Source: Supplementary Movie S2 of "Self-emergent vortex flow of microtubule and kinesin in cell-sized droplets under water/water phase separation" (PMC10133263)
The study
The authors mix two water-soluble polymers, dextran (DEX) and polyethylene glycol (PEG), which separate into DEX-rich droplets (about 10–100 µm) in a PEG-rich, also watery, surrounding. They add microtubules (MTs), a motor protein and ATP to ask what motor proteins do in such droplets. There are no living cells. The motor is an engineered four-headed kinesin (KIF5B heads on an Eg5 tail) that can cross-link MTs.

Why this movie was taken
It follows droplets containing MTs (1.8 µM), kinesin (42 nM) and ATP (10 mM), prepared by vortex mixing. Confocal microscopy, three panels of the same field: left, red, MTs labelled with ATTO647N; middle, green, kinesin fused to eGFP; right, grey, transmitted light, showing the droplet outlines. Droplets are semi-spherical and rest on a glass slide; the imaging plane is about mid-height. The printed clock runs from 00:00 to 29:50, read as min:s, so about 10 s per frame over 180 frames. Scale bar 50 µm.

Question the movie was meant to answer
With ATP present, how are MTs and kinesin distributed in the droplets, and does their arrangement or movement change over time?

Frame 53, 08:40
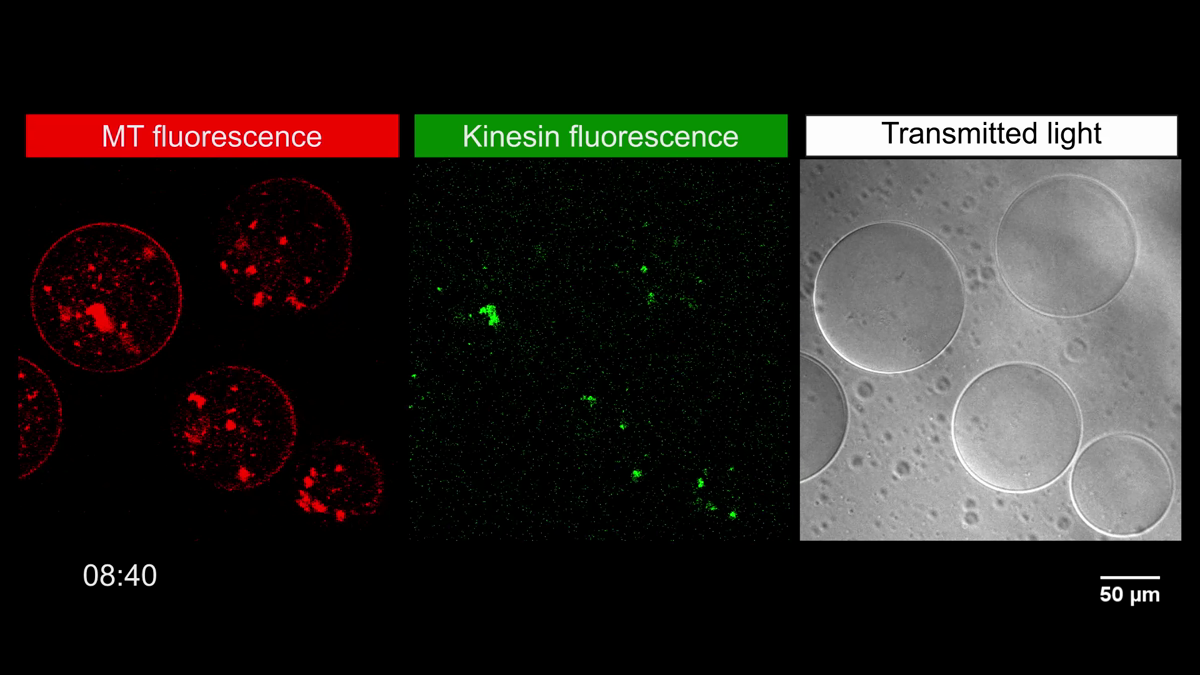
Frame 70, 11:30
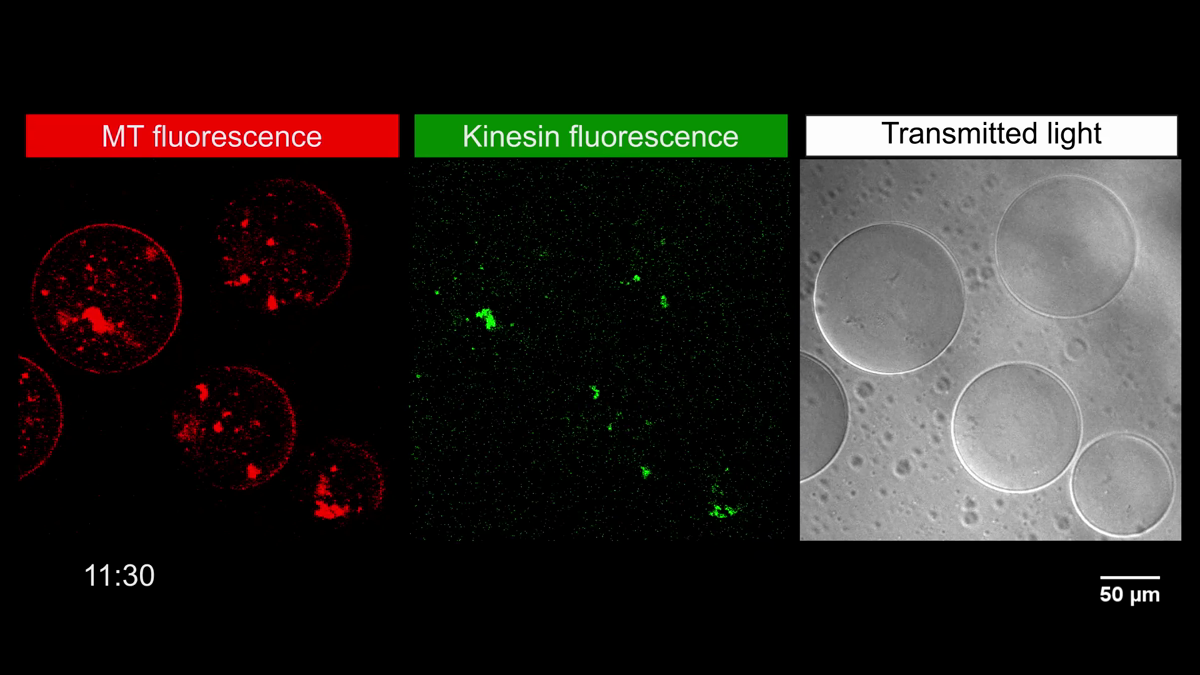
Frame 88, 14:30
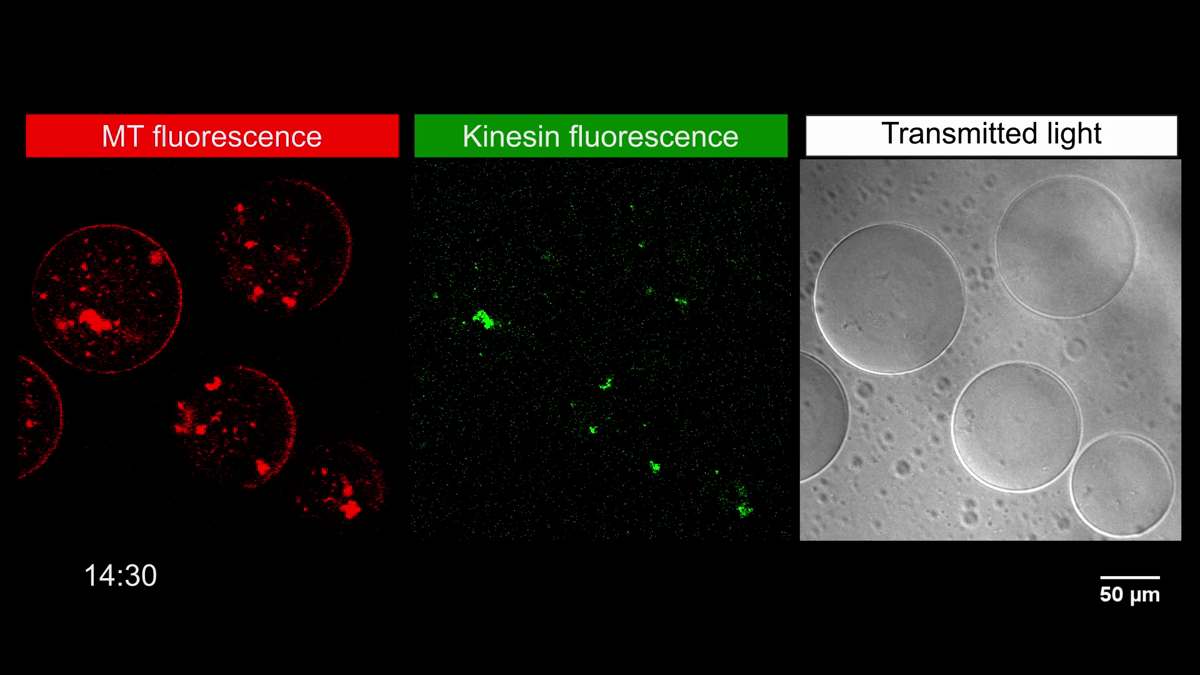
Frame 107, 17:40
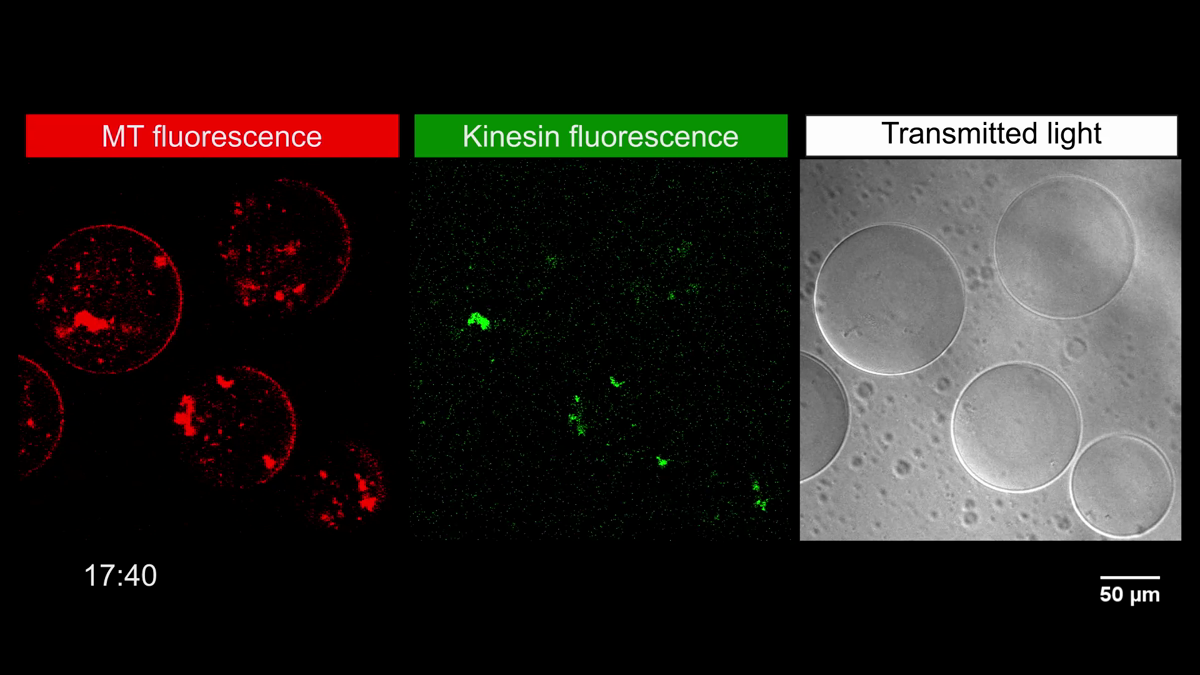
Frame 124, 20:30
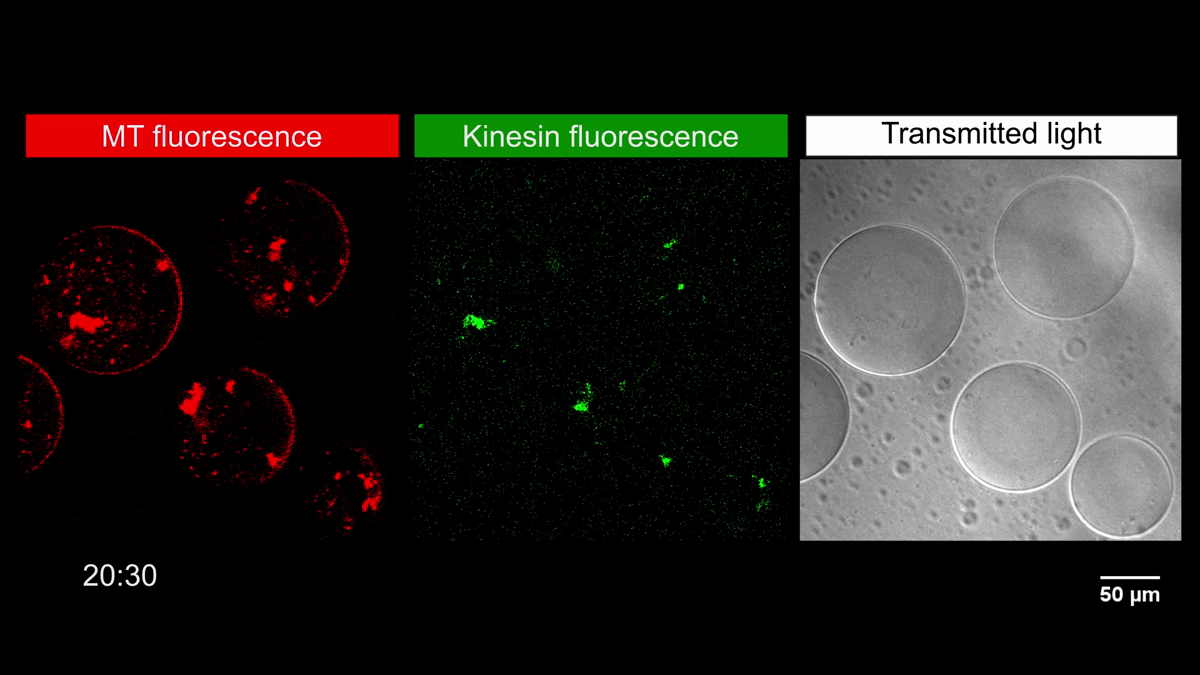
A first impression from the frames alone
Paired loops run toward the MT-coated side of the interface and speed up, opposite to passive surfactant spreading. Frames: interfacial MT texture and rim bundles move from both flanks toward the side that keeps its MTs, and bundles return through the middle. The notes put the return speed at about 0.05 rising to near 0.2 µm per second while the coated arc shortens. Established: a passive adsorbed layer that lowers tension should pull the interface from coated to bare regions, spreading the layer and braking any flow that compacts it. Inference: flow up the MT gradient that accelerates suggests energy input, such as kinesin contracting the interfacial MT network and dragging fluid, with cap growth and flow reinforcing each other. The droplets do not visibly translate, so the work goes into internal circulation.

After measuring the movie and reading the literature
Motor-driven double whirl feeds a nearly still cap
In all eight droplets measured, surface material slides towards the side where microtubules collect while the collected cap barely moves, and the return flow through the middle usually speeds up; the paper already describes this double vortex.

What cannot be tested comes first. No supplied movie lacks ATP or kinesin, so the claim that motors supply the energy rests on the paper's text, stills and phase diagram, not on my measurements. The position of the force is also untested.

What is seen is clear. Droplets here carry a coat of microtubules and cross-linking kinesin. In 8 of 8 droplets with usable rims (four in S2, three in S1, one in S3), surface material converges on one side from both flanks. It returns through the middle. In S2 the return speed rises from 12 to 68, 38 to 163 and about zero to 133 nm/s, while the coated arc shrinks from a full ring to 100-142 degrees. Across the three movies speed ends higher than it began in 7 of 8 droplets with interior measurements; one S1 droplet loses its backflow and another gains little. In S4, with twice the microtubules, 2 of 2 droplets are nearly static.

The proposed engine fits less well. Just outside the cap edge the surface moves faster than just inside it in 8 of 8 droplets in the last window, for example 212 against 11 nm/s in the central one. Some earlier or single windows break this pattern and are listed. In S2 most compaction falls in the first half, yet return speed keeps rising; in S3 the cap width hardly changes after about 3 min while return flow climbs from 122 to 196 nm/s. Cap arc and speed anticorrelate, but both follow time. Mutual reinforcement is therefore not shown, and the cap looks more like a stagnant collector. The authors reached a similar view from the shifting vortex core.

A passive drive is unlikely but not excluded. Caps in S1-S3 point roughly right, S4 could be static merely because its interface is fully coated, and speed depends on kinesin only at the highest dose in Fig. S3c. Against it, small outer droplets barely move, though they may sit on glass, and caps point left as well as right in Figs 3c and 4b.

The source paper already shows this movie's kymograph, double roll, cap and contractile model, and plots a modest speed rise. The nearest other paper opened, on actin caps, reports flow that slows as the cap contracts. What is left is quantitative: the inside/outside contrast, and acceleration beside a still cap. A cleared interface resisting less would explain it, but that is inference. Interest is low to moderate.

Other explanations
1. Cap contraction as engine, cap and flow reinforcing each other (reader's version): about 15-20%. For: arc and speed anticorrelate in 3 of 3 S2 droplets (-0.98, -0.89, -0.99), but both follow time. Against: arc-loss rate does not rise with speed (-0.62, -0.12, -0.97); cap slowest in 8 of 8; S3 speeds up at a nearly fixed cap width.
2. Passive drive (thermal or solutal Marangoni, evaporation, PEG flow) sweeping MTs into a stagnant cap: about 10%. For: caps point roughly right in the measured droplets of S1, S2 and S3; a stagnant cap would look the same; S4 is not a clean motor control because a fully coated interface could be too stiff to flow. Against: outer tracers nearly still in S2, static without ATP by the text, caps point both left and right in Fig. 3c and one points left in Fig. 4b.
3. Bulk contractile aggregates drive the backflow and the surface follows: about 10%. For: large aggregates ride in the return stream. Against: surface speeds outside the cap usually exceed return speeds.
4. Drift, focus, bleaching or fitting artefact: under 3%. Against: opposite signs on the two flanks in 8 of 8 droplets, static S4 texture, small droplet shifts.

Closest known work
PMC10133263, the source paper (opened): same loops, cap and active-contraction explanation, and the remark that the cap does not contribute. Left as new: only the count-backed inside/outside speed contrast and that speed-up outlasts most compaction.
PMC3996625, Abu Shah and Keren 2014 (opened, passages): actin cortex in emulsion droplets forms a polar cap by myosin-driven surface flow at 1-4 µm/min; that flow slows as the cap contracts, here circulation mostly speeds up beside a still cap.
PMC7349012, Vogel 2020 (opened, passages): minimal actomyosin cortices amplify local contraction into directed flow; different motor and interface.
PMC8263611, Chen 2021 (opened, passages): kinesin-MT droplets in oil circulate as a bulk active fluid; no cap in passages read.
PMC13624651 (search abstract only, not opened): capped laser-heated droplet with particle motion against Marangoni flow; different drive.

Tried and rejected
Global phase correlation of transmitted light locked to fixed illumination (0.0 shift); outlines and tracers used instead. S1 d0 left its fitted circle, so its rim was not used, only interior PIV. S4 d4 ring runs past the panel edge; angles near 180 degrees ignored. First arc threshold mixed bleaching and bundles and was replaced. Lower-right S2 interior flow not measured: small, full of large aggregates. Arc-speed correlation rejected as causal evidence because both follow time.

